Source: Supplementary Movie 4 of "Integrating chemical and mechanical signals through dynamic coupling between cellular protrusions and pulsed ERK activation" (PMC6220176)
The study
The authors image live reporters of Ras, PI3K and ERK signalling in cultured human and mouse cancer cell lines, to examine how Ras and ERK activities relate to each other within single cells.

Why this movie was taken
It follows one MCF7 (human breast cancer) cell for hours; no added stimulus or drug is mentioned. Top left, RBD-RFP by TIRF (only the cell surface near the coverslip), in intensity pseudocolour; RBD binds active Ras at the membrane. Bottom left, ERKKTR-GFP by epifluorescence, in grey; this reporter moves from nucleus to cytoplasm when ERK is active and returns when it is not. Right, images computed from the RBD channel by frame differencing, which shows thresholded rises in intensity over time: top (RBD-Prt), signal assigned to protrusions; bottom (RBD-Int Fl), internal signal after removal of boundary pixels. The grey line appears to be the cell outline. One frame per 90 s; printed clock (h:min:s) 00:06:00 to 05:36:00. Scale bar 10 µm.

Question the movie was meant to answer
How, if at all, do Ras activities at the cell edge and interior relate in time to ERK activity in the same cell?

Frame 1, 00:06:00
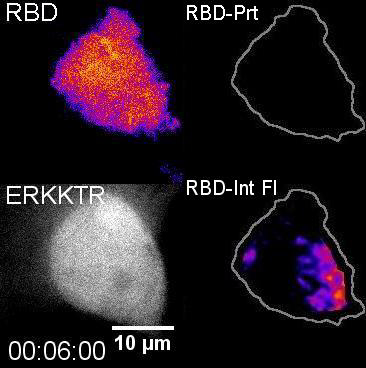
Ras sits on the inner face of this MCF7 cell's plasma membrane and, when GTP-loaded, recruits effectors by their Ras-binding domains. Through Raf it drives MEK and then ERK, and through PI3K and Rac it can promote actin-based protrusion. From other work, MCF7 cells carry wild-type Ras but mutant PI3K, so Ras here can still cycle on and off. RBD-RFP reports active Ras at the basal membrane, while ERKKTR leaves the nucleus as ERK phosphorylates it, integrating the cell's Ras output over minutes. With no stimulus mentioned, the test is whether spontaneous local Ras events, at the edge or inside it, are followed by cell-wide ERK changes.

At this moment the cell has RBD over its whole basal surface, with mild patchiness. Ras activity appears to be rising inside the boundary, mainly in a broad zone along one flank plus a small patch on the opposite side, while no rise is assigned to protrusions. Closer membrane contact with the coverslip could also raise the TIRF signal. ERKKTR is spread fairly evenly, without a clearly emptied or filled nucleus; the small dim spot may be a nucleolus. ERK is therefore probably at an intermediate level, though one frame of a rounded cell cannot settle this.

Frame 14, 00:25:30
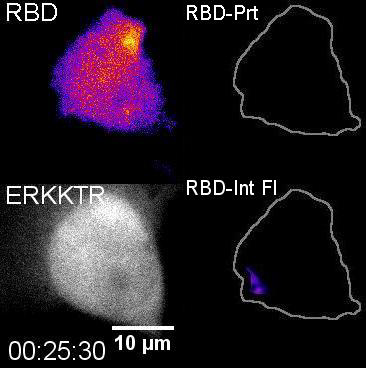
Ras activity has concentrated into one spontaneous burst a few micrometres wide, just inside the cell's upper flank, and is now subsiding as ERK activity climbs. RBD began rising there by about 9 min, climbed strongly from 12 to 19 min, then stopped rising and dimmed by 25 min. This rise, spread and fall is what a self-amplifying Ras patch, later shut off by GAPs or other delayed inhibition, would probably produce. The neighbouring edge pushed out about 1 µm between 6 and 18 min, which fits local Ras promoting actin through PI3K and Rac, although none of the signal is scored as protrusion.

The earlier flank-wide rise was transient, and RBD has fallen over much of the remaining basal membrane, through lower Ras activity, reporter drawn into the patch, looser adhesion or bleaching. A weak new rise has appeared on the opposite side, beside a recently indented edge.

ERKKTR is now leaving a broad rounded area around the dim spot, which identifies that area as the nucleus and the spot as probably a nucleolus. The cytoplasm-to-nucleus ratio was about 1.04 at the start, turned upward at 15–17 min and has reached 1.22. The cytoplasm gained signal while the nucleus lost it, so this is export rather than bleaching. Ras at the edge rose some six minutes earlier, as expected if it drives Raf, MEK and ERK, though the first flank-wide rise could also contribute.

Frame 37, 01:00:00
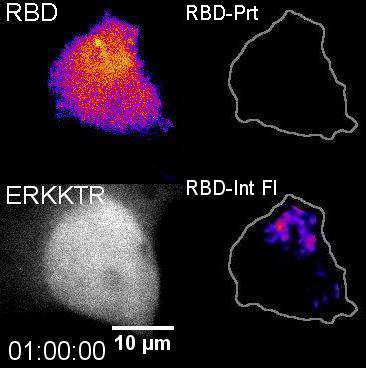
The cell has completed a full ERK pulse while its active Ras shifted from one tight burst to broader, shorter-lived episodes. ERKKTR export peaked at 28:30, with a cytoplasm-to-nucleus ratio of about 1.25, and the reporter then flowed back until the ratio levelled near 1.0 by about 55 min. The pulse peaked roughly nine minutes after the first Ras burst stopped climbing, which fits delay through Raf and MEK plus reporter transport. In zebrafish, this type of reporter responds to injury within a few minutes (PMC6170801).

The first burst lingered past 31 min and had largely faded by about 42 min. The weak rise on the opposite side became a compact patch at about 28–31 min, as its indented edge filled out by over 1 µm, and had stopped rising by 35 min. From 34:30 to 39 min, a much wider rise lit the upper left flank and the right interior together, yet nuclear ERKKTR kept returning. After a quiet moment near 42 min, rises appeared along one flank, then at the lower border. Now RBD is climbing across the upper interior, over a wider area than the first burst but less intensely.

This pattern suggests an excitable Ras network, in which positive feedback fires locally and delayed inhibition resets it, though changing adhesion could contribute to the broad TIRF rises. The wide internal episode did not prolong the ERK pulse, so location or duration of Ras activity may matter more than area, or ERK may have been refractory.

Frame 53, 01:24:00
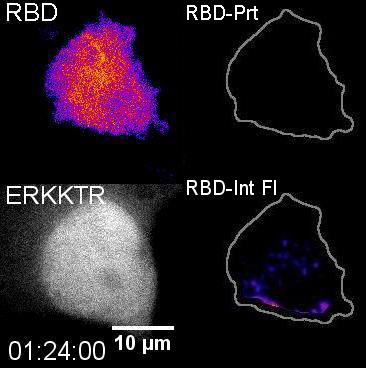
The upper Ras episode has switched off, and the cell has moved on to weaker, scattered activations. RBD there had nearly stopped rising by 1:04:30, and the raised zone then dimmed over several minutes, leaving a more moderate signal through the middle of the basal membrane. The upper membrane did not refire, while a small patch rose briefly at the left flank around 1:16 and was over by 1:19:30. This is what local refractoriness after firing, from GAPs or another slow inhibitor, would probably produce.

RBD is now rising along the lower border, with weak specks farther in. Because this rise is a thin band hugging an almost stationary edge, slight spreading or tighter contact with the coverslip could contribute as well as Ras activation. Nothing is scored as protrusion.

ERKKTR remains evenly spread more than 20 minutes after the broad upper episode. That should be long enough for the reporter to respond, so this episode probably did not shift cell-wide ERK activity much.

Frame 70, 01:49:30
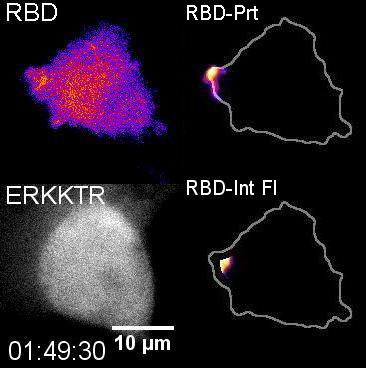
The cell has produced its first clear Ras-rich protrusion, and ERKKTR has begun to leave the nucleus. The scattered rise spread through the lower and central basal membrane by about 1:28, then ended by 1:36, leaving a quiet spell. The left flank sharpened into a point by 1:40:30, before any rise was scored there. RBD rose weakly at that point by 1:45, and within another 4.5 minutes the edge had pushed out a further 1.5 µm, about 3 µm beyond its place at 1:31.

Newly attached membrane brightens in TIRF anyway, but RBD in the protrusion exceeds that of most other margins, so Ras is probably active there. The protrusion and internal signals adjoin and are probably one patch split by the analysis. Ras, PI3K and Rac could be reinforcing actin assembly, although the early sharpening suggests that actin or adhesion may have started it. This flank fired briefly at 1:16, so its membrane has probably recovered from refractoriness.

RBD has dimmed across the opposite side, perhaps through reporter depletion, weaker adhesion or bleaching. The ERKKTR cytoplasm-to-nucleus ratio stayed near 1.0 through the broad 1:28 episode, then turned upward at about 1:45 and has reached 1.07. ERK is therefore rising almost together with the edge event, too close in time to tell from this movie which starts first or whether both follow a shared input.

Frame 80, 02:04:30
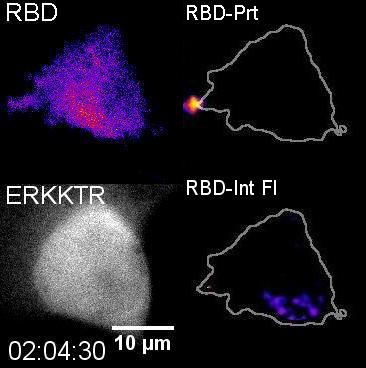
The cell has ended its first protrusive Ras episode and started a second, thinner protrusion a few micrometres along the same flank, while ERK activity has risen in two steps. RBD stopped rising in the first protrusion by about 1:54, then dimmed over most of the basal membrane by 2:00. Partial recovery near the lower border makes bleaching alone an unlikely cause. Ras inactivation, weaker adhesion or a focus shift could explain the drop.

A small neighbouring lobe began extending at 2:01:30 and within three minutes became a narrow process almost 3 µm long, while the first protrusion shrank to a blunt stub. Actin growth probably shifted to this site beside the spent one. RBD in the process is weaker than in the cell body, so its protrusion score could largely reflect newly attached membrane rather than Ras activation.

The cell body has shifted slightly toward this flank as the opposite edge drew in. ERKKTR export continued after the first protrusion until the cytoplasm-to-nucleus ratio reached 1.12 at about 1:56, some six minutes after the protrusion signal peaked, and then paused. The nucleus began losing reporter again at about 2:02, as the process extended, and the ratio is now 1.15. Two steps for two protrusions fit edge activity feeding ERK, but the second process carries little RBD, and the lower-border rise that began near 2:03 could contribute too.

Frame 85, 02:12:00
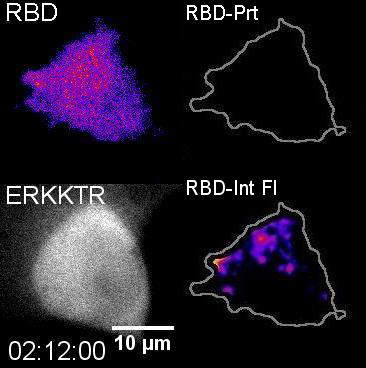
The cell has pulled back its thin process, Ras activity has moved to that flank and then into the upper interior, and ERK activity has reached a high plateau. The process stopped growing by about 2:07:30 and retracted roughly 3 µm by 2:12, so its actin or adhesion probably could not sustain it, consistent with its weak RBD signal. The analysed outline still encloses that lost extension, so it seems to lag the cell.

Meanwhile the lower-border rise faded by 2:09, as RBD climbed at the base of the process and at the neighbouring stub. Membrane gathered by retraction could contribute at the base, but the stub became brighter and pushed out slightly, which favours renewed Ras activity there. The upper basal membrane is now firing again, about 40 minutes after it last gained RBD, so it has probably recovered from inhibition. This recovery also makes bleaching a poor explanation for the 2:00 dimming.

ERKKTR has left the nucleus clearly: the same broad rounded area that emptied in the first pulse is dim again, and the cytoplasm along the left flank is brighter. The cytoplasm-to-nucleus ratio climbed fastest at about 2:04:30 and has been near 1.25 since 2:09. Most of that climb came before the upper interior fired, so the interior episode is unlikely to have caused it.

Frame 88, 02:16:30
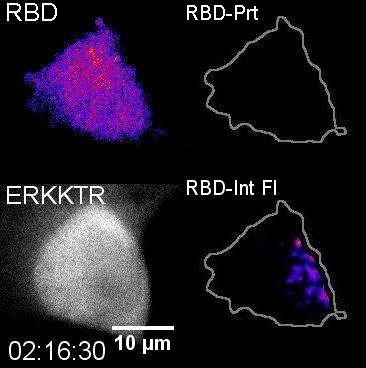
The active Ras zone is sweeping across the basal membrane, from the left flank and upper interior toward the opposite flank, just as ERK activity passes its peak. At 2:12 RBD was rising mainly at the left stub and upper interior, with a small patch toward the right. By 2:15 the first two had nearly stopped rising while the right-hand patch spread toward the edge, and by 2:16:30 the rise was confined to a band along the right flank. The upper membrane stays bright after its rise ends, so the moving zone probably marks an activation front ahead of slower inactivation, while the stub has already dimmed.

An excitable network could produce this, with active Ras triggering neighbouring membrane at roughly 2 µm per minute, but separate sites firing in sequence, or the cell shifting its adhesion rightward, would look similar. The right edge barely moves and no protrusion is scored, so this Ras activity is not yet driving visible spreading.

The nucleus is still depleted of ERKKTR, but the cytoplasm-to-nucleus ratio held at 1.25 until 2:15 and has now slipped to 1.22. ERK activity has therefore probably begun to fall although Ras is firing over a wide internal area, which suggests that this area is poorly coupled to ERK or that feedback is already shutting ERK down.

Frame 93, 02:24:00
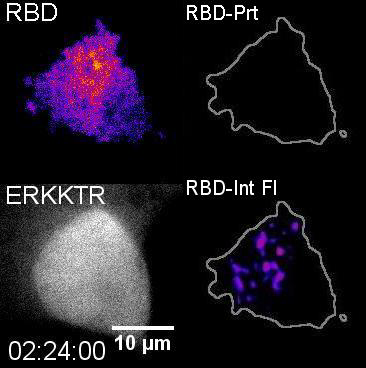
The active Ras zone has stopped at the right flank and activity has returned to the cell's interior, while ERK activity falls. The rise along that flank narrowed to its upper margin by 2:19:30, and the lower right membrane then dimmed from about 2:21. From 2:22:30, RBD rose as scattered patches through the middle and left of the basal membrane, strengthening by 2:24 and adding to a now much brighter upper interior. The earlier idea of slow inactivation behind a front therefore needs revising: this membrane intensified again within minutes, so it was not strongly refractory.

Positive feedback could be reinforcing Ras there while inhibition wins on the right. However, the opposing gain and loss could also come from reporter redistribution or the cell shifting its adhesion. On the left, spots of contact now sit apart from the main footprint, so the membrane between them has probably lifted or withdrawn.

No protrusion is scored. ERKKTR is returning to the nucleus, with the cytoplasm-to-nucleus ratio down from 1.22 to 1.08 in under eight minutes. The Ras sweep across the right flank has therefore not sustained the pulse, and any response to the latest interior rise would still be to come.

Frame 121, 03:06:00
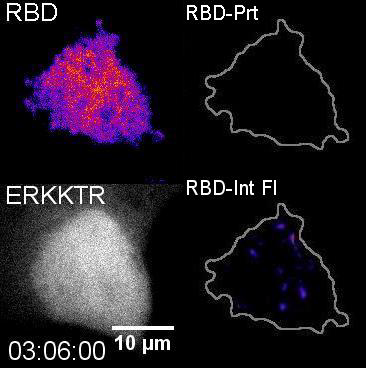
The cell has gone from one concentrated Ras zone to raised RBD over most of its basal membrane, while ERK has dropped to its lowest level so far. The upper interior had nearly stopped rising by 2:31:30 and faded by 2:37:30, as small rises appeared near the lower left edge and inside the lower right flank, leaving RBD nearly even by 2:45. The right flank then rose at 2:52:30, and by 2:58:30 the upper and central interior were firing too. At 3:06 only weak, scattered rises continue, so the episode is levelling off.

The upper interior has thus fired again after roughly 35 minutes, probably once inhibition relaxed. Gains on both sides cannot come from reporter merely shifting across the basal membrane; recruitment from the cytosol fits, though closer adhesion or a focus shift could also contribute.

The isolated lower right contact joined the footprint as a short process by 2:45, without any protrusion score. ERKKTR has refilled the nucleus, which now makes the upper centre brighter than the surrounding cytoplasm. The cytoplasm-to-nucleus ratio passed 1.0 at about 2:30 and has stayed near 0.87 since 2:57. The strong 2:24–2:27 interior episode did not interrupt this return, so it produced no ERK pulse, and the 2:58 episode has produced none yet.

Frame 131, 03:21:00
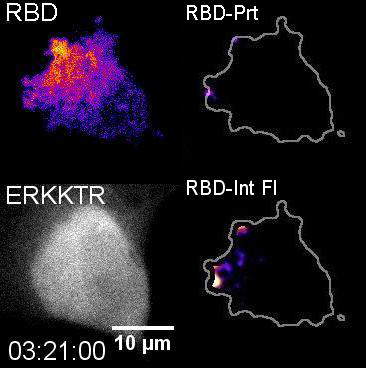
The cell has polarised, gathering active Ras on its upper left flank while losing it across the opposite, lower right side, and a strong ERK pulse is under way. RBD began rising in a band just inside that flank by 3:09, and tightened into a compact patch at the edge by 3:13:30. The edge pushed out over 2 µm into a blunt lobe by 3:18. Here the internal rise came first, unlike in the first protrusion, so Ras acting through PI3K and Rac is a plausible driver of actin assembly.

Competition for a limited reporter or Ras activator, a spreading inhibitor, or adhesion shifting leftward could explain the opposite loss; the lower right contact has separated again. By 3:21 the lobe has nearly stopped brightening, and Ras is firing at the left flank, where the notch between two small processes is filling.

ERKKTR is leaving the nucleus fast: the broad rounded area right of centre has dimmed while the cytoplasm around it brightened. The cytoplasm-to-nucleus ratio was flat near 0.87 until about 3:12 and has reached 1.21, climbing most steeply near 3:19:30. Export thus followed the start of the edge burst by roughly 3–6 minutes. The broad episode at 2:58–3:04 also came before it, but similar internal episodes at 1:28 and 2:25 had no such sequel, so the edge burst is the likelier trigger.

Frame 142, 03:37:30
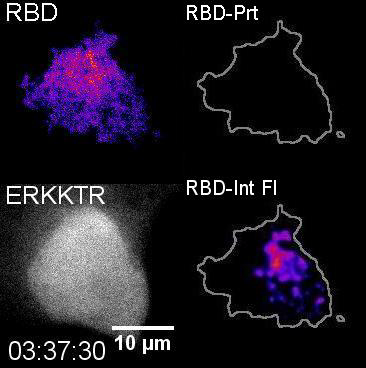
The cell has passed the peak of a strong ERK pulse and let its left-sided polarity collapse, and Ras is now firing toward the side that was depleted. Active Ras kept building at the left flank to about 3:24, filling the notch, and the edge drew out into a short point by 3:27 as the rise weakened. The internal rise again preceded most of the edge advance, supporting Ras as a promoter of actin assembly here. The neighbouring upper left lobe faded and then withdrew about 2 µm, so it probably needed continued Ras signalling or adhesion.

After a quiet spell at 3:31–3:34, RBD rose across the upper centre and right interior while the left stayed dim. Left-side inhibition, or release of a shared reporter or activator, could explain this reversal; a uniform focus change would not. Nothing is scored as protrusion.

ERKKTR export peaked at about 3:27, with a cytoplasm-to-nucleus ratio of 1.37, the highest yet, and the ratio has since fallen to 1.08 as the nucleus refills. Nucleus and cytoplasm changed in opposite directions across a sharp nuclear border, so cell thickness cannot explain this. The peak came as the second of two adjacent edge bursts faded, so their outputs may have added up, and ERK fell soon after both had ended.

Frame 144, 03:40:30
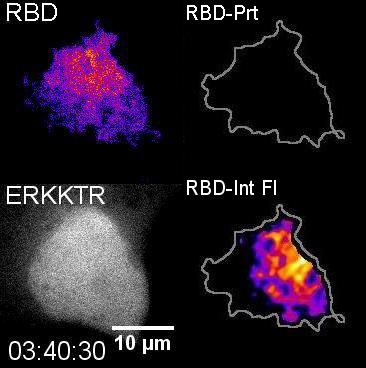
The cell is amplifying the reversal into a strong Ras episode across the right half of its basal membrane, while ERK keeps declining. Scattered rises in the upper centre and right joined within 90 s, then intensified, most strongly just inside the upper right flank. Gains that grow from frame to frame fit positive feedback on Ras. Because weak spots had already appeared near the lower right, many sites probably fired nearly together rather than one front crossing the cell.

Meanwhile the left flank has dimmed and its contact has broken into sparse spots as the tip drew back slightly. This strengthens the case for left-right competition or left-sided inhibition, but a shift of adhesion toward the right would also produce both changes. The lower right contact has rejoined the footprint through a thin link, yet the right edge hardly moves and nothing is scored as protrusion.

ERKKTR continues to refill the nucleus, with the cytoplasm-to-nucleus ratio down from 1.08 to 1.01 in three minutes. The fall has not slowed as this Ras episode builds, but it is too soon to judge a new ERK response.

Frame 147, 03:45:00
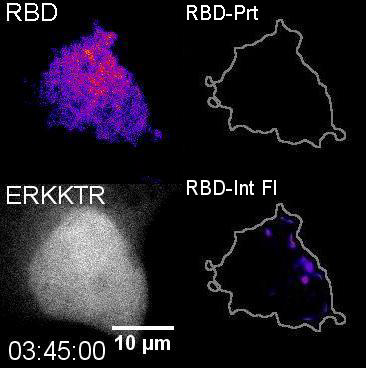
The cell is ending its right-sided Ras episode, and the shutdown crosses the membrane from the interior toward the right edge. RBD stopped climbing on the inner, left side of the active zone first. The remaining rise shrank to a band along the right flank by 3:43:30 and to weak specks by 3:45. The upper centre has dimmed meanwhile, leaving a narrower raised strip through the upper right and into the top process.

Inhibition following the activation, through GAPs or another slow regulator, could produce this order, and would mean activity travelled somewhat rightward after its near-simultaneous start. A rightward shift of adhesion remains possible, since the left contact has now broken into two small spots. However, the right edge has barely moved and nothing is scored as protrusion, so even this strong internal episode has not driven visible spreading.

Nuclear ERKKTR is still rising, and the cytoplasm-to-nucleus ratio has fallen to 0.92. ERK thus kept switching off through the largest internal Ras rise scored so far. Either this interior activity couples poorly to ERK, or ERK is refractory so soon after its own pulse; a late reporter response is still possible.

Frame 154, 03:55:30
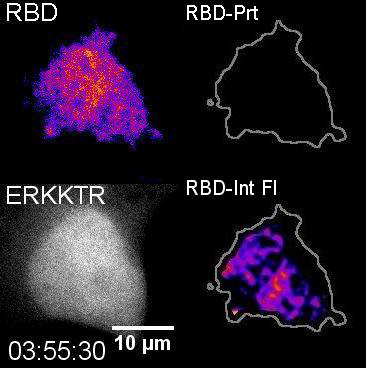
The cell has rested briefly and is now firing Ras across most of its basal membrane, including the left side that was depleted, while ERK stays low. Almost nothing was rising at 3:46:30. A small patch then appeared just inside the lower left edge by 3:48. By 3:51 that corner was scored as protruding, and it became an RBD-rich lobe about 2 µm long, so Ras again preceded edge advance and could be promoting actin there.

Weak rises at both lower flanks and the centre multiplied by 3:52:30. They then intensified through the centre and into the upper left within 3 minutes, as positive feedback starting at several sites would probably do. The left flank is firing about 30 minutes after its last burst, consistent with recovery from inhibition. The lower right also gained RBD, so strict left-right competition no longer explains the pattern, though tighter adhesion or a focus shift could contribute to so broad a rise.

ERKKTR finished returning to the nucleus by about 3:54, and the cytoplasm-to-nucleus ratio has settled near 0.87, its level before the last pulse. Fifteen minutes after the strong right-sided episode there is no new export, so that episode produced no ERK pulse. Any response to the small lobe or to this broad rise cannot yet be judged.

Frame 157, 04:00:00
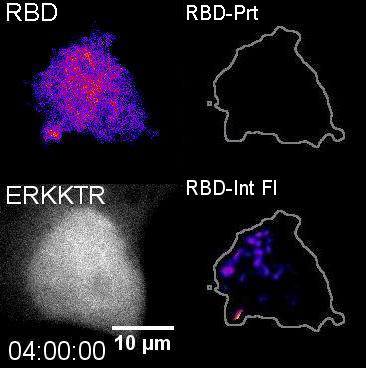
The cell is shutting off its broad Ras episode within minutes, while one small lobe at the lower left escapes the shutdown. RBD peaked across the centre and upper left at about 3:57, then dimmed from the right side inward by 3:58:30 and over most of the basal membrane by 4:00. The last weak rises lie in the upper left and at the left flank, where the strong patch barely moved the edge. GAPs or another delayed inhibitor would probably produce this order, although loosening adhesion or a focus shift could add to so wide a loss.

The lobe instead brightened and widened, with a trace of protrusion score on its inner side at 3:57–3:58:30. Global dimming or bleaching cannot explain this, so local feedback among Ras, PI3K and actin is probably sustaining Ras there, though tighter contact remains possible.

ERKKTR stays nuclear, with an unchanged cytoplasm-to-nucleus ratio near 0.87. Nine minutes after the lobe was first scored as protruding, ERK has not followed this small edge event. Either such a lobe is too small to drive a pulse, or ERK is still refractory after the one that ended minutes ago.

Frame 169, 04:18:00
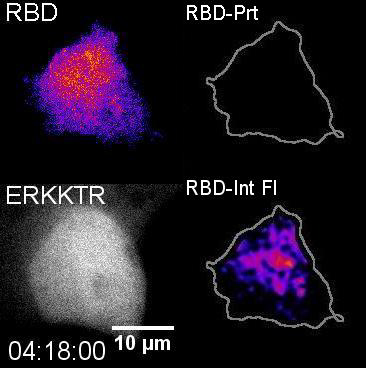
The cell has rested and then launched one of its stronger internal Ras episodes, across the upper and central basal membrane. Nothing was rising at 4:03. A small patch fired near the base of the top process by 4:09 and nearly stopped by 4:12. A second focus then grew in the upper left interior by 4:15, and three minutes later the rise filled the centre and reached the upper right flank. Separate weak starts followed by rapid spread fit an excitable network crossing threshold as inhibition from the 3:57 episode wanes. The lower membrane stays dim, so a uniform focus change is unlikely, though adhesion shifting upward could contribute.

The lower left lobe lost most of its RBD by 4:06 and has since withdrawn about 2 µm, so its Ras activity outlasted the shutdown only briefly. No protrusion is scored now.

ERKKTR stays in the nucleus, with a cytoplasm-to-nucleus ratio of about 0.85. The small dim spot is sharper against this filled nucleus, as a nucleolus would be. Neither the 3:57 episode nor the small lobe has raised ERK in 20 minutes, and it is too early to judge the response to this episode.

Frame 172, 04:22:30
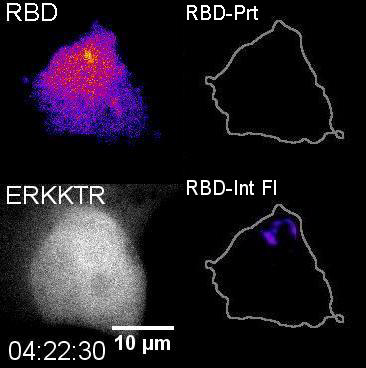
The cell is ending this internal Ras episode by narrowing it to a small focus, while most of the fired membrane stays on a plateau. The rise thinned through the centre by 4:19:30 and withdrew toward the base of the top process by 4:21. By 4:22:30 only a small patch and a weak crescent there were still climbing. The patch matches a spot about 1–2 µm wide that is now the brightest RBD on the basal membrane. A short slanted streak has been visible at much the same place since the first hour and brightens with each upper episode. A lasting fold or contact is therefore the likelier cause, although positive feedback could still be outlasting inhibition there.

The upper half keeps raised RBD, so Ras has mostly stopped activating further rather than switched off. The lower membrane stays dim, and the edge hardly moves, with nothing scored as protrusion.

ERKKTR is slightly brighter through the upper centre, which is the upper part of the nucleus, and the cytoplasm-to-nucleus ratio has eased to about 0.83. The reporter is thus still moving inward if anything, and no nuclear export has begun.

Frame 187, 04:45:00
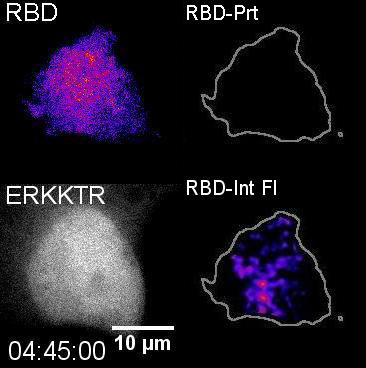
The cell has switched off its upper Ras plateau, rested, and is now firing again through the centre of its basal membrane. RBD in the upper half fell sharply by 4:27, so the plateau was brief. The small bright focus near the top process dimmed but persisted, which suggests sustained local Ras activity or a stable fold or contact.

Apart from a weak, short-lived rise at the right flank at 4:30, the membrane stayed nearly quiet until scattered spots appeared at 4:42. By 4:45 rises had spread widely, strongest in the lower centre, which stayed dim in the 4:18 episode. This fits waning inhibition letting several sites cross threshold, although closer adhesion could contribute.

During the quiet spell the left flank slowly extended a process about 2 µm long, without a protrusion score, so actin or adhesion can reshape this edge without a detected Ras burst. More than 25 minutes after the 4:18 episode, ERKKTR shows no clear export, so that episode produced no resolvable ERK pulse.

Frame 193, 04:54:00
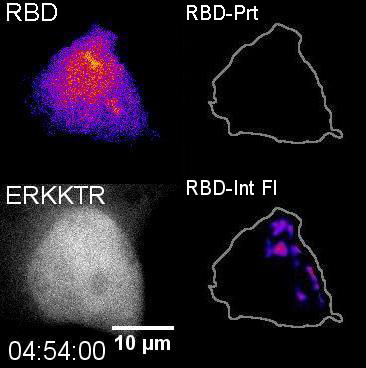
The cell has carried this Ras episode from the lower centre to the upper interior and right flank, where activation is now confined to a few spots. The rise grew through the lower and central membrane until 4:48, then almost stopped within 90 s. By 4:51 it had picked up near the base of the top process and spread in specks toward the right. By 4:54 only two patches near that process, a strip along the right flank and a spot inside it were still rising.

RBD stays high through the upper centre, so activation has again stopped before Ras switched off. The focus near the top process has brightened and lengthened to about 3 µm, at the same place as at 4:22. A site with extra Ras activators could refire this way, but a stable fold or contact enriched in membrane would also amplify each episode.

The left process withdrew by over 1 µm, and nothing is scored as protrusion. ERKKTR's dim spot is larger and clearer, but the surrounding signal stays bright, so this is not convincing nuclear export.

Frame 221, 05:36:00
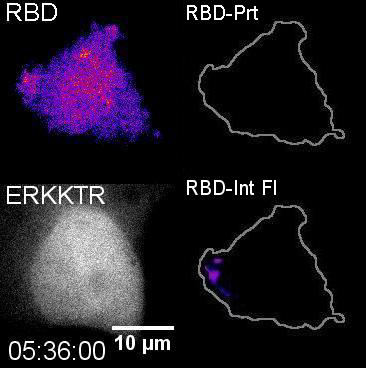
The cell held Ras on a long upper plateau, then shifted activity toward its edges and built an RBD-rich lobe on the left flank. New rises were almost absent at 5:07–5:15, yet RBD stayed high, so inactivation lagged well behind activation. By 5:22:30 the plateau had dimmed and the lower left interior fired, followed by the top process and a small left knob by 5:28:30. That knob, scored weakly as protruding from 5:28:30 to 5:34:30, widened and reached about 3 µm beyond the earlier edge by 5:36 as RBD rose inside it and fell through the centre. Ras and actin feedback probably sustained this growth, although new contact adds signal. The upper focus has faded with the plateau but stays in place, as it has between earlier episodes, which fits a stable fold or contact that makes each episode look brighter.

ERKKTR remains nuclear, over 40 minutes after the broad 4:45 episode, so that episode gave no ERK pulse. The cytoplasm-to-nucleus ratio has crept from 0.86 to 0.89 as the knob grew, but it wandered this much in quiet periods, and the movie ends too soon to tell. Across the movie, ERK pulsed three times, peaking at about 0:28, 2:13 and 3:27, each time after or during a compact Ras burst at an advancing edge. The largest internal episodes, at 3:40, 3:55, 4:18 and 4:48, gave none.

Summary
Ras-GTP at the plasma membrane can drive ERK through Raf and MEK, and actin assembly through PI3K and Rac. In this MCF7 cell, RBD rose and fell repeatedly across the basal membrane with no stimulus mentioned, as an excitable network of positive feedback and delayed inhibition probably would.

A compact burst at the upper edge (0:09–0:25) gave way to broader internal episodes near 0:36, 1:00 and 1:27. An RBD-rich protrusion formed on the left flank at 1:45–1:50, followed by a thin, RBD-poor process at 2:04. RBD polarised to the upper left at 3:09–3:21, then reversed to the right by 3:40. Broad internal episodes followed near 3:57, 4:18 and 4:45, before a left lobe grew by 5:36.

ERK pulsed three times. ERKKTR left the nucleus and returned, with cytoplasm-to-nucleus ratios peaking at about 1.25 (0:28), 1.25 (2:13) and 1.37 (3:27). Each pulse took roughly 35–50 minutes from onset to return. The nucleus lost signal as the cytoplasm gained it, so bleaching or thickness cannot explain them. From 3:54 to the end, ERKKTR stayed nuclear.

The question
ERK followed edge activity, not interior activity. Export began six minutes or so after the first edge burst, with the first protrusion at 1:45, and 3–6 minutes after the upper left burst at 3:09. The second pulse rose in two steps, matching the two protrusions of 1:49 and 2:04. Over the movie, the protrusion signal correlates with the ERKKTR ratio about 7–8 minutes later; the internal signal shows no significant correlation. The four largest internal episodes, at 3:40, 3:55, 4:18 and 4:48, drew no pulse.

The limits are real. This is one cell with three pulses. The first edge burst was scored as internal although its edge advanced about 1 µm, and the 3:01 interior episode also preceded the third pulse. A small lower-left lobe at 3:51–4:01 drew no response. The timing cannot show causation, nor exclude a shared upstream input.

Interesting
First, the scored area of Ras activity predicts ERK poorly: the 3:40 episode was the largest of the movie, yet ERK kept falling. Edge Ras may meet adhesions or scaffolds that couple it to Raf, or ERK may be refractory after a pulse. The dissociation is clear; its cause is not. Optogenetic Ras activation of equal size at edge and centre, started well after a pulse, would separate these. Adhesion deserves testing, because a companion MCF7 movie, described as showing protrusions that do not adhere, keeps ERKKTR nuclear.

Second, Ras and edge advance did not keep one order. The flank sharpened by 1:40:30 before any scored rise, whereas RBD rose first at 3:09–3:18. Actin and Ras may each start the loop. In latrunculin-treated *Dictyostelium*, Ras waves persist without a functional actin cytoskeleton (PMC6432713), so actin need not start every event. Imaging RBD, F-actin and a membrane marker together, with acute actin or PI3K inhibition, would test it.

Third, the second ERK step accompanied a process with little RBD. Adhesion could be feeding ERK there, or the lower-border rise could be. My confidence is low. An adhesion marker beside both reporters would help.

